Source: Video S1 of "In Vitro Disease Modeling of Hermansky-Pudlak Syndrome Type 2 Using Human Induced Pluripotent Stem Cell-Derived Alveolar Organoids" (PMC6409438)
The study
The authors made iPSCs from a patient with mutations in AP3B1 (a subunit of the AP-3 trafficking complex), corrected one mutation, and grew alveolar organoids from both lines to compare their alveolar type 2 cells. These cells store surfactant in lamellar bodies.

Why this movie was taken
It is part of a lamellar body secretion assay. EpCAM+ epithelial cells from passage 0 organoids were reseeded on coverglass, stained, and given a secretagog cocktail (forskolin, ATP, ionomycin, PMA). Left panel: patient cells (HPS2-AO). Right panel: gene-corrected cells (cHPS2-AO). Red: LysoTracker, marking lamellar bodies. Green: FM1-43, a free-lipid dye used to assess lamellar body exocytosis; red and green together look yellow. Live confocal, 60× objective, 37°C. Printed clock about 4.6 s to 5 min 36.6 s, 133 frames, so about 2.5 s apart; whether clock zero is the moment of stimulation is not stated. Scale bars 5 µm.

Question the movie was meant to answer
How do the LysoTracker and FM1-43 signals behave over time in each cell type under secretagog stimulation?

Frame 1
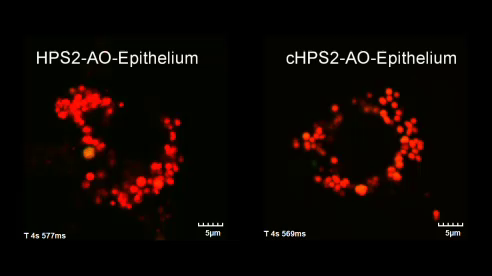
Each panel appears to show an alveolar type 2 cell, or a small part of the epithelium, packed with lamellar bodies, the lysosome-related organelles that store surfactant as layered phospholipid. Proton pumps keep them acidic, so LysoTracker accumulates inside, although it also labels ordinary lysosomes. In type 2 cells generally, AP-3 helps sort membrane proteins to these organelles. The secretagogs drive exocytosis through cAMP (forskolin), purinergic receptors (ATP), calcium (ionomycin) and protein kinase C (PMA). When a lamellar body fuses with the plasma membrane, FM1-43 can enter through the fusion pore and light up as it meets surfactant lipid, while LysoTracker diffuses out rapidly [PMC4852769]. The test is whether cells lacking normal AP-3 function release as readily as corrected ones.

At this first time point both cells hold a large store of acidic organelles, mostly about 1 µm across, around a dark region that is probably the nucleus. The cells do not start equal in FM1-43. In the patient cell it is close to absent, except for one large body carrying both dyes and a fainter tint in a large body of the lower row. In the corrected cell most bodies already carry a faint FM1-43 signal, about twice the patient level, stronger in a few, and there is one faint FM1-43 spot without LysoTracker. Dye taken up by endocytosis, or earlier fusions, could explain this; one frame cannot distinguish them.

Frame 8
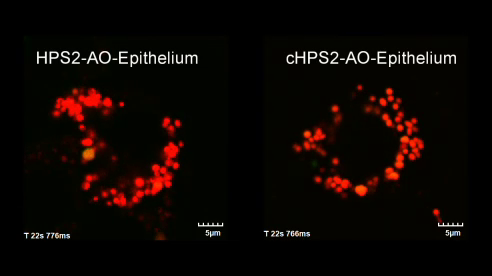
Neither cell has begun detectable secretion: over these 18 s no lamellar body newly gains FM1-43, and the acidic store remains largely intact in both. Lamellar body exocytosis is known to be slow; in rat type 2 cells given ATP the median delay to fusion was about 100 s [PMC3897396], so this quiet period does not yet separate the genotypes.

The double-labelled body in the patient cell holds both signals almost steady. Its retained LysoTracker argues against a wide-open fusion pore, making dye taken up earlier more likely than a fresh fusion, though a narrow pore remains possible. The corrected cell's faint FM1-43 spot is also unchanged.

What does change is organelle position. In the patient cell, bodies below the upper cluster separate and those along the opposite side regroup. Most bodies in the corrected cell barely shift, but one small acidic body at the upper gap of its ring moves about 2 µm outward, away from the presumed nucleus, which suggests motor-driven transport. Jostling or movement through the optical section could explain other shifts, so LysoTracker spots that fade or appear without FM1-43 cannot be counted as release or new organelles.

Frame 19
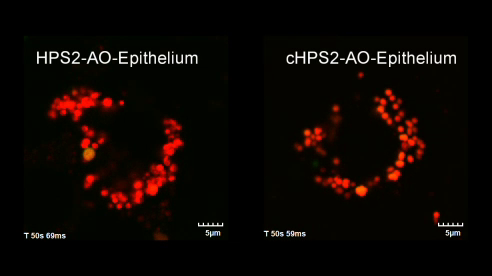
The two cells already lose acidity signal at different rates, although neither is visibly secreting. By 50 s the corrected cell's total LysoTracker signal has fallen by about a fifth, spread across its bodies, against about a tenth in the patient cell, while FM1-43 has not risen in either. LysoTracker loss without FM1-43 gain is not the paired change expected at fusion. It could be a cell-wide fall in acidity or bleaching; many bodies start at the display ceiling in both cells, so early losses are underestimated.

The patient cell's double-labelled body has now kept both dyes for about 45 s. An open pore should let protons and LysoTracker escape, so this strengthens the case for a sealed, acidic compartment that acquired FM1-43 earlier, probably by endocytosis or by fusion with a dye-carrying endosome.

Its neighbours remain mobile: small acidic bodies gather beside it, and those along the opposite side pack into a more continuous row. In the corrected cell, the small body that left the upper gap runs about another 2 µm outward and then halts. Dim, blurred bodies near the presumed nucleus give way to sharper, brighter ones, probably organelles moving into focus rather than new ones forming.

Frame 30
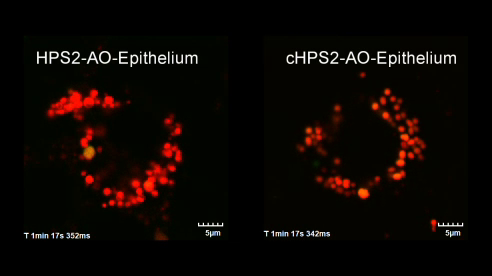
No lamellar body in either cell shows an abrupt FM1-43 rise paired with LysoTracker loss through 77 s, so neither genotype has yet shown a clear fusion in this plane. The corrected cell's bodies nevertheless keep fading in LysoTracker, now by about 30% of the total since the start against about 10% in the patient cell, while FM1-43 stays level in both. A loss shared by so many bodies fits a cell-wide fall in acidity or bleaching better than organelles fusing one by one.

The patient cell's double-labelled body stays the same size and in place, but its balance shifts slightly toward FM1-43. FM1-43 itself has not increased, so this is partial LysoTracker loss rather than dye entry; falling acidity or bleaching could cause it. A large body in the lower row keeps the faint double signal it has carried from the first frame, so this is not a new fusion.

Traffic continues in the patient cell. Small bodies appear to leave the chain above the double-labelled one toward the upper cluster, while the opposite row loosens, partly undoing its earlier packing. Such reversible rearrangement fits motor-driven transport or jostling, not net release. The corrected cell's bodies shift only slightly, and its faint FM1-43 spot does not grow.

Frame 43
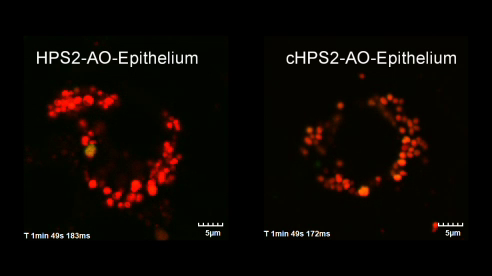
Neither cell has switched to obvious secretion by 109 s: no lamellar body flares with FM1-43 while losing LysoTracker. The corrected cell has now lost about 40% of its LysoTracker signal and the patient cell under 20%, and FM1-43 is still essentially level in both. The corrected bodies therefore look more evenly double-labelled because LysoTracker is fading over FM1-43 that was already there, not because dye has entered.

The patient cell's double-labelled body stays in place and tips further toward FM1-43 in the same way: its LysoTracker weakens by roughly a fifth while its FM1-43 holds steady. That suggests a slow fall in acidity, or bleaching, rather than pore opening or dye entry. The faint double signal in the large lower-row body dips here, within the range of its earlier fluctuations as neighbours and focus shift, so it shows neither an early fusion nor its end.

The patient cell's lower row spreads into separate bodies, and small ones regroup along the opposite side, so organelle mobility continues without clear release. In the corrected cell, several bodies near the presumed nucleus dim more than the rest, most likely by leaving focus. One body in its side cluster looks slightly richer in FM1-43, but only because its LysoTracker has fallen.

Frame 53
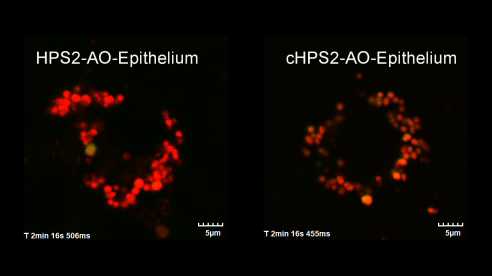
Both cells still show no lamellar body with an abrupt FM1-43 rise paired with LysoTracker loss at 136 s. In the corrected cell, though, FM1-43 now begins to rise slightly across the population, by about 10%, after staying level while LysoTracker fell. A spread-out, gradual rise could be slow dye entry or delivery by endosomes, but is too small to call secretion.

In the patient cell, the double-labelled body keeps losing LysoTracker and its FM1-43 now slips a little too, so it is not filling with dye. The FM1-43 edge on its upper side is probably a small offset between the two channels, because bodies in the corrected cell show it on the same side. Around it, the lower row closes up again, and a bright body at the row's near end gives way to dimmer ones without gaining FM1-43, so it probably left focus.

The corrected cell also shows directed transport. Its largest double-labelled body steps about 1.5 µm away from the presumed nucleus, mostly within about 7 s, then slows. An isolated acidic body outside the ring, which had drifted outward, runs about 2.5 µm back toward the cell within about 10 s. Both fit motor-driven transport, and the large body keeps both dyes, so movement has not become visible release.

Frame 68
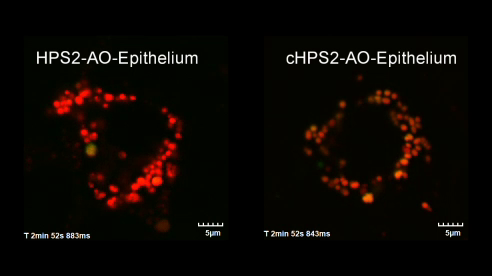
The corrected cell's lamellar bodies are now changing in both dyes, and the gap between the cells is plain, though neither shows an abrupt single-organelle fusion. Since the start the corrected cell has lost nearly half its LysoTracker signal, and since about 110 s its FM1-43 has risen by about 17%. Over a third of its bodies now carry a clearly mixed signal, while the patient cell has lost about a quarter of its LysoTracker with little change in FM1-43. This broad, gradual shift could reflect slow FM1-43 entry, through narrow pores or endosomal delivery, with falling acidity. Bleaching could explain the LysoTracker part but not an FM1-43 rise, and the cells began with unequal FM1-43, so it is not yet evidence of secretion.

The corrected cell's largest double-labelled body has nearly stopped after its earlier step and leans further toward FM1-43, still without emptying. The isolated acidic body outside the ring moves more than 1 µm further toward it.

The patient cell's organelles continue to rearrange: the upper chain extends in single file along the presumed nucleus, the opposite row straightens, and the lower row breaks up. This looks like transport around the nucleus rather than release. The patient's double-labelled body barely moves and keeps both dyes.

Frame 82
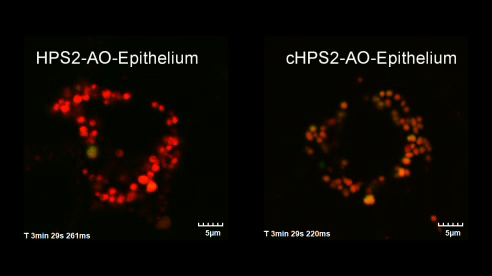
The corrected cell continues its slow, population-wide drift toward a mixed signal, with LysoTracker still falling and FM1-43 now about a quarter above its early level. About half of its bodies are clearly mixed. With no single body flaring or emptying, gradual acid loss with slow dye entry remains possible; bleaching would explain only the LysoTracker part.

Its clearest event is long-range transport. The isolated acidic body outside the ring waits about 14 s, then travels roughly 3 µm farther from the presumed nucleus, reaching about 0.3 µm/s. A thin LysoTracker-positive extension points ahead of it, suggesting motors pulling membrane along a track, probably a microtubule. Its earlier approach to the large double-labelled body was therefore not the start of a lasting meeting.

In the patient cell, bodies along the opposite side creep around the presumed nucleus toward the upper chain, while the large body in the lower row shifts about 1.5 µm the other way, so the cell is not simply rotating. That large body keeps its faint FM1-43 tint and bright LysoTracker. The double-labelled body stays put and has lost about half its LysoTracker, with FM1-43 drifting down rather than up: mobility still without clear release.

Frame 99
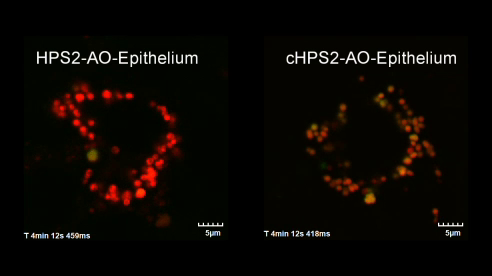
Neither cell shows abrupt release by 252 s, but the corrected cell's organelles keep losing LysoTracker, by nearly 60% in total, while FM1-43 stands about 30% above its early level. Some bodies at the upper end of its ring and one in the side cluster are now markedly FM1-43-rich; the side-cluster body has gained about a third in FM1-43 since about 110 s, slowly rather than in a step. A faint FM1-43-rich spot also appears beside the largest double-labelled body. This fits slow acid loss with gradual dye entry, though focus contributes for the blurred bodies at the upper end.

Transport in that cell runs both ways. A small acidic body leaves the ring's outer edge and travels about 3.5 µm outward, the largest double-labelled body moves about 1 µm outward and back, and the isolated body beyond the ring reverses and returns about 2.5 µm, trailing a thin extension. Opposing motors on microtubules could explain these reversals, so outward travel alone does not mean commitment to secretion.

In the patient cell, the large lower-row body slides about 2.5 µm past its neighbour, which joins a tightening cluster, without visible fusion between them. The double-labelled body shifts slightly and its LysoTracker loss slows, with FM1-43 holding. Surrounding bodies have dimmed too but remain dominated by LysoTracker.

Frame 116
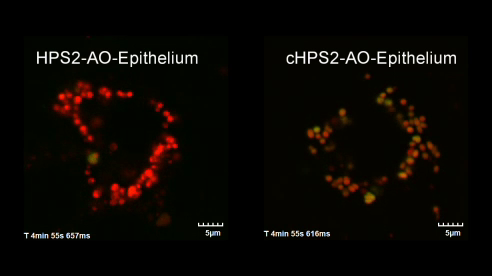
The patient cell's main event is an encounter between organelles. A small acidic body, apparently from the pair between the double-labelled body and the lower row, reaches the double-labelled body within about 20 s. It then crosses or skirts it over roughly 10 s and lingers at the far edge, toward the presumed nucleus. It stays a distinct LysoTracker spot and the larger body's FM1-43 does not spread into it, so passage above or docking fits better than fusion with full mixing; brief exchange through a small pore cannot be excluded. The large lower-row body slides another 2 µm in the same direction into a cluster and slows. Its FM1-43 tint dims there, probably through focus or overlap with neighbours, since it does not empty.

The corrected cell's slow shift continues: LysoTracker falls a little further, FM1-43 edges up, and nine in ten bodies now carry a clearly mixed signal. At the upper end of its ring a pair of FM1-43-rich bodies sharpens within about 10 s, but LysoTracker brightens with FM1-43, so the pair most likely moved into focus rather than fused. The isolated outer body has largely stalled. The faint, long-standing FM1-43 spot fades away, probably out of focus, while FM1-43 persists beside the largest double-labelled body, which looks lobed and may be several lamellar bodies clustered together. Still no clear release in either cell.

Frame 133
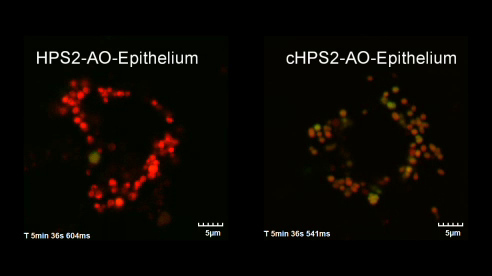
By the end, the corrected cell's lamellar bodies carry much more mixed LysoTracker and FM1-43 signal than the patient cell's. Since the start the corrected cell has lost nearly two thirds of its LysoTracker signal and gained about 45% in FM1-43; the patient cell has lost about 40% of its LysoTracker with little FM1-43 gain. That fits readier dye access in corrected cells, but I still see no abrupt single-organelle release in either. With one cell of each, possible bleaching and different early labelling, the contrast is only suggestive.

In the patient cell, the double-labelled body now shows about as much FM1-43 as LysoTracker without shrinking, but its FM1-43 is about a fifth lower than at the start. It became relatively FM1-43-rich by losing LysoTracker, not by taking up dye. The small acidic body beside it stays separate and moves out past its edge toward the presumed nucleus, supporting brief docking or passage over fusion. The large lower-row body leaves the cluster and continues about 2.5 µm in its earlier direction along the row, most of it within about 12 s. Its FM1-43 tint returns as it clears its neighbours, so the earlier dimming was not loss of contents.

In the corrected cell, FM1-43 stands out further in the side-cluster body and at the upper end of the ring, while the isolated traveller stays nearly stalled.

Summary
Alveolar type 2 cells store surfactant in acidic lamellar bodies, which hold LysoTracker. At exocytosis, FM1-43 should enter through the fusion pore and meet surfactant lipid while LysoTracker escapes. At 4.6 s both cells hold large acidic stores around a presumed nucleus. The patient cell has one large body carrying both dyes and little FM1-43 elsewhere; most corrected bodies already carry faint FM1-43, about twice the patient level. The corrected cell changes in two stages. Its LysoTracker falls from the start, by about a fifth at 50 s and 40% at 109 s, while FM1-43 stays level. From about 136 s FM1-43 rises slowly across the population, reaching about 45% above its starting level by 336 s, when LysoTracker is down nearly two thirds. The patient cell loses about 40% of its LysoTracker over the movie with little FM1-43 gain; its double-labelled body becomes relatively FM1-43-rich only because LysoTracker fades. Organelles keep moving: patient rows pack and loosen, one large patient body travels along the lower row, and corrected bodies make runs of up to about 4 µm, some reversing. Neither cell visibly empties its store.

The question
Partly. Under the secretagogs the corrected cell loses LysoTracker faster and its bodies gain FM1-43, whereas the patient cell retains more LysoTracker and gains little FM1-43. Comparing 4.6, 109, 209 and 336 s shows both stages. The direction fits impaired stimulated exocytosis in the patient cell and its improvement after correction, but I saw no single body gain FM1-43 abruptly while losing LysoTracker. The sudden FM1-43 increases I found came with LysoTracker or with movement, as expected from focus or transport. In rat type 2 cells given ATP, only one or two bodies fused per responding cell [PMC3897396], so a change shared by most bodies does not look like ordinary exocytosis. The early LysoTracker loss could be bleaching or a cell-wide fall in acidity; the later FM1-43 rise needs another cause. Many bodies start at the display ceiling, so LysoTracker losses are underestimated. One cell per genotype, unequal starting FM1-43, an unstated stimulation time and no unstimulated control prevent a firm conclusion.

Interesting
Many corrected lamellar bodies shift together over minutes, first losing LysoTracker and only later gaining FM1-43. Even the isolated acidic body outside the ring dims by about half, so the loss is not confined to bodies near one release site. They may lose acidity and then admit dye slowly; ionomycin, which can exchange calcium for protons, might contribute. The order is clear, its cause uncertain. Unstimulated and single-secretagog controls, and a luminal pH sensor, would test this.

The patient's double-labelled body loses over half its LysoTracker, mostly before 252 s, yet keeps its size and about four fifths of its FM1-43. It could be a fused body retaining insoluble surfactant, whose release after fusion can take minutes to hours [PMC2882333], or an endosome-derived compartment losing acidity. I am confident of the change, not its identity. An extracellular fluid-phase dye, an ABCA3 tag and correlative electron microscopy could distinguish these.

Movement is often reversible in the corrected cell, where bodies run out and back, whereas the patient's large lower-row body pauses in a cluster and then continues the same way. Opposing motors on microtubules are likely. The corrected cell's ring also shifts by about 2.5 µm as a whole over the movie, so only faster or contrary moves count as transport. Whether AP-3 loss alters mobility is speculative. Three-dimensional tracking with labelled microtubules, nocodazole and many cells would test both.

